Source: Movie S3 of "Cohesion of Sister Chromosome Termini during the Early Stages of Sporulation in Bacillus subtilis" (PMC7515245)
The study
The authors use time-lapse imaging of live cells in a microfluidic chamber at 32°C to follow the chromosome terminus region during early sporulation, when the cell divides asymmetrically into a small prespore and a large mother cell.

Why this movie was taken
It films strain CRW594, which carries spoIIIE36, a mutation that abolishes DNA translocation by SpoIIIE, the DNA pump at the asymmetric septum. Red is TetR-mCherry bound to a tetO array at 171°, marking the terminus region. Green is WALP23-GFP, marking the cell membrane and division septa. Single overlay panel. The caption gives T3-T8 hours after resuspension in sporulation medium and a 1 µm scale bar. Imaging was typically every 3 min; 70 frames at that interval would cover only about 3.5 h, so the end time is unsure.

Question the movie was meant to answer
Where are the terminus foci over time, relative to each other and to the septum, when SpoIIIE cannot translocate DNA?

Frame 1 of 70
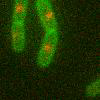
These are Bacillus subtilis cells starved into sporulation. Normally, replication yields two sister chromosomes that stretch from pole to pole, with origins toward the poles and termini near mid-cell. A septum then forms near one pole and closes around the prespore chromosome, trapping roughly its origin-proximal third. SpoIIIE, a DNA pump in that septum, moves the rest across, with the terminus arriving last. In spoIIIE36 cells the pump cannot translocate DNA, so the prespore chromosome should stay threaded through the septum and its terminus should remain in the mother cell with its sister. The movie can test whether the two termini separate there without being pulled apart by the pump.

For now the cells appear not to have divided asymmetrically: WALP23-GFP outlines the cells but shows no clear band near either visible free pole. In the bent chain, stronger membrane signal between two TetR-mCherry foci probably marks a medial septum from an earlier vegetative division, leaving one terminus focus in each cell. The neighbouring chain looks similar, though its lower focus is faint, perhaps out of focus. A single focus could be one unreplicated terminus or two sisters too close to resolve, so replication status is still open.

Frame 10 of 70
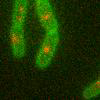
In at least two cells, the terminus has probably been replicated, and the sisters can come apart before any polar septum is evident. In the upper cell of the bent chain, TetR-mCherry resolves into two foci early in the interval, then returns to one broad focus by the end. In the upper cell of the neighbouring chain, one focus becomes two that remain apart through the last few frames. The SpoIIIE mutation makes pumping an unlikely cause. Thermal motion, chromosome compaction or ongoing segregation could move the termini, and the return to one focus suggests a loose, reversible separation, although the second spot may simply have left the focal plane.

Both lower cells keep essentially one focus each, so whether they hold one terminus or two close sisters is still open. The lower focus in the straighter chain brightens and dims, supporting focus as the reason it looked faint earlier. WALP23-GFP still shows no clear polar septum, only the persistent medial boundary.

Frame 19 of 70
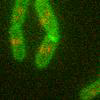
The lower cell of the bent chain is probably building its polar septum. WALP23-GFP starts to concentrate near the junction with its sister around frames 13-14, becomes a clear oblique band by 16-17 and stays near that brightness to 19, so most of the build-up takes three or four frames. Two membranes growing inward, stacked in the light path, would raise the signal this way. The band lies about half a cell width on the lower cell's side of the earlier boundary, a plausible polar site, but remodelling of the old junction as the chain bends remains possible.

If this is a polar septum, both termini are on its mother-cell side. TetR-mCherry in that cell broadens into a close pair around frame 11, before the band brightens, merges, then separates again at 19, so the terminus there has probably replicated, which was open before. The upper cell also shows two foci again. That supports loose, reversible sister separation needing neither a completed septum nor DNA pumping. The straighter chain shows no clear polar septum, but its lower cell's focus splits at 12 into two faint spots nearly a cell width apart and is one focus again by 14, so its terminus has probably replicated too.

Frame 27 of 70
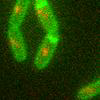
The upper cell of the bent chain is probably now building its own polar septum, at the end away from its sister. WALP23-GFP begins to concentrate there around frames 21-22 and becomes a broad, bright patch by 23-24. The field cuts off that end, so a junction with an unseen neighbour remains possible. That cell's two termini merge at 22, then are apart again at 24 and 26, both on the presumed mother-cell side, and one lies near the new membrane. A prespore chromosome stalled through the septum might hold its terminus there, but this is a guess.

In the lower cell, the band persists, which favours a lasting septum over brief remodelling. Its termini separate along the cell at 20, then stay together, so a septum does not by itself keep sisters apart without pumping.

The lower cell of the straighter chain resolves two foci again at 26 and draws them closer at 27, still without a clear septum. It has also lengthened by about a sixth since the start, so this cell is still growing while its neighbours divide asymmetrically.

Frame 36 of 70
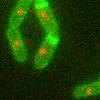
Blocked DNA pumping is probably holding both sister termini in the mother cell. The lower cell of the bent chain has had its septum band since about frame 14, roughly an hour if imaging was every 3 min, yet its TetR-mCherry signal has not fallen and stays as one compact focus near mid-cell. In the paper's wild-type movie, the mother-cell signal drops by about half some eight frames after the septal band appears, as if one terminus had left, and the remaining focus sits against the septum. No focus then shows in that wild-type prespore, probably because it holds too little TetR: a companion strain carrying tetR near the origin, where the prespore receives it early, does show one. An empty prespore here is therefore no proof of blocked transfer; the undiminished mother-cell signal is the better evidence.

In the upper cell, the termini repeatedly blur together and resolve again: they are apart at 30 and 33 and form one stretched focus now. They have shifted slightly away from the septum, which weakens my guess that one terminus was held there.

The straighter chain still shows no clear polar septum, and its lower cell's two foci have merged by 30 and remain unresolved. Sisters therefore stay close and can rejoin with or without a septum.

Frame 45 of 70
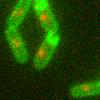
Sister termini are still drifting apart and rejoining, most clearly where no polar septum has been detected. In the lower cell of the straighter chain, TetR-mCherry splits at frame 43 into two foci nearly a cell width apart, one close to the medial junction, then is back to one broad focus by 45. So free movement can separate sisters that far without pumping. Mother-cell sisters that separate in septated cells therefore need not have been pulled apart. The upper cell also stretches into a pair at 43 and remains broad.

Both presumed septa in the bent chain persist, and neither mother cell loses TetR-mCherry signal, so there is still no sign that a terminus has left. The lower cell's termini stay together, ending as a broader, dimmer focus; the upper cell's alternate between spread and compact. This continues to fit blocked translocation. The WALP23-GFP patch in the lower cell has grown gradually to about one and a half times its area at frame 27, spreading from the septum toward the sister junction, across the presumed prespore. The upper patch has also grown. Engulfing membrane or accumulating probe could each do this.

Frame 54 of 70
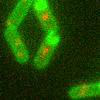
Sister termini in the straighter chain, where no polar septum has been detected, are still free to roam over much of the cell. Its lower cell keeps one TetR-mCherry focus through frame 51, then has two from 52 to 54, about a cell width apart, with one now toward the free pole. In its upper cell the focus dims and drifts toward the medial junction, while a faint second signal comes and goes at the far end of the visible cell, clearest at 54, possibly its sister. Thermal motion of loosely held chromosomes could do this, though slow segregation could too.

In the bent chain, the upper cell's termini spread around 48-51 and regroup by 53. The lower cell's stay close, stretching toward the septum without crossing it, as blocked translocation predicts.

WALP23-GFP at that septum is now a compact, rounded patch covering the presumed prespore. Engulfing membrane is possible. In other work, pumped DNA inflates the prespore, and without pumping it looks deflated [PMC7780723]. The patch cannot show that difference: a similar rounded patch forms in the paper's wild-type movie, and the prespore outline is not resolved here.

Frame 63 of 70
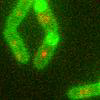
Sister termini in the lower cell of the straighter chain now seem to be separating more lastingly. Its earlier pairs rejoined within a few frames, but two TetR-mCherry foci have been resolved in every frame since 52, mostly one to one and a half cell widths apart, one toward the medial junction and one near the free pole. That would be just over half an hour at 3 min per frame. Segregation or crowding between the chromosomes may be keeping them apart. WALP23-GFP shows no clear septum in this cell yet, only slightly brighter membrane near mid-cell, so the separation needed no pumping and apparently began without a division wall. In the upper cell, the terminus signal fades and reappears farther from the junction, but it is too faint to track as one locus.

In the bent chain, the upper cell's termini spread, compact at 59 and spread again. The lower cell's broaden around 60-61, then return to one compact focus, slightly farther from the septum than at 54, so the earlier stretch toward it was not the start of transfer. Neither mother cell's TetR-mCherry signal falls. Both septal patches stay rounded and change little in size, which by itself does not tell whether the prespores receive DNA.

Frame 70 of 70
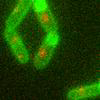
The lower cell of the straighter chain is probably starting to divide near mid-cell, the vegetative pattern, instead of at a pole. From about frame 64 WALP23-GFP brightens there into a band about as distinct as the chain's medial junction was at the start, and it stays in place while the TetR-mCherry foci move. The two termini remain one to one and a half cell widths apart, on either side of the band, the inner one lying close to it. They had separated before this band was clear, so ordinary chromosome segregation, not a finished wall or pumping, probably parted them. Closure of the septum is not resolved.

In the two cells with presumed polar septa, both sister termini probably end the movie close together in the mother cell. The lower cell of the bent chain keeps one focus, which broadens across the cell around 69 and tightens again without approaching the septum. The upper cell's spread signal gathers by 65 and stays mostly compact. Neither cell's TetR-mCherry signal has fallen since septation, which fits blocked translocation; earlier work also found that terminus separation during sporulation depends on SpoIIIE. A chromosome trapped in a septum could restrain its terminus, but that is a guess, and two septated cells cannot settle it.

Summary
In sporulating *B. subtilis*, a polar septum closes around one sister chromosome, and SpoIIIE normally pumps the rest into the prespore, terminus last. In spoIIIE36 cells that transfer is blocked. Times below assume 3 min per frame, which is unconfirmed. Before any polar septum was evident, TetR-mCherry resolved into two foci in some cells by frame 10 (about 27 min), so their termini had probably replicated. WALP23-GFP then marked presumed polar septa in the bent chain: in the lower cell, beside its sister, from frames 13-14 (about 39 min), and in the upper cell from frames 21-22 (about 63 min). Both grew into rounded patches. Their termini separated and rejoined on the presumed mother-cell side, and the mother-cell TetR-mCherry signal did not fall up to frame 70 (about 3.5 h). The straighter chain showed no polar septum. Its lower cell lengthened, its termini separated briefly at first and then lastingly from frame 52, and a membrane band appeared near mid-cell from about frame 64 (about 3.2 h), probably a medial division septum.

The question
The movie answers partly. When SpoIIIE cannot translocate DNA, both termini probably remain in the mother cell, usually close together and away from the septum. After septation, the lower cell of the bent chain briefly shows a pair (frames 19-20), then mostly one compact or stretched focus (36, 54, 70). The upper cell's pair separates repeatedly (24, 26, 30, 33, 48-51) but is mostly compact from 65. The best evidence is that mother-cell TetR-mCherry stays undiminished; in the paper's wild-type movie it halves some eight frames after the septal band appears, and the remaining focus sits against the septum. The lack of a prespore focus is weak evidence, because the wild-type prespore shows none either; a strain with tetR near the origin was needed to see it. Only two cells inform this, one focus does not prove two sisters, and the upper septum lies at the edge of the field.

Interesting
1. The lower cell of the straighter chain keeps two termini apart in every frame from 52 to 70, and membrane gathers near mid-cell from about 64. It may be segregating and dividing as in vegetative growth. Confidence is high for the separation, moderate for a medial septum. Following the band to closure, with origins and termini labelled together, would test this.

2. The WALP23-GFP septal patches brighten and roughly double in area between frames 19 and 54, spreading across the presumed prespore. Engulfing membrane may be wrapping the prespores, or the probe may accumulate there. A similar patch forms in the wild-type movie, so it does not report pumping. A pulse of membrane-impermeant dye, higher-resolution imaging and an engulfment-defective spoIIIE36 strain could distinguish these.

3. Neighbouring chains differ: both visible cells of the bent chain apparently divide at a pole, while a cell of the other chain lengthens and seems to divide medially. Shared ancestry could give sisters similar Spo0A activity, but chance is equally plausible with so few cells. Tracking lineages with a Spo0A-dependent reporter would test it.

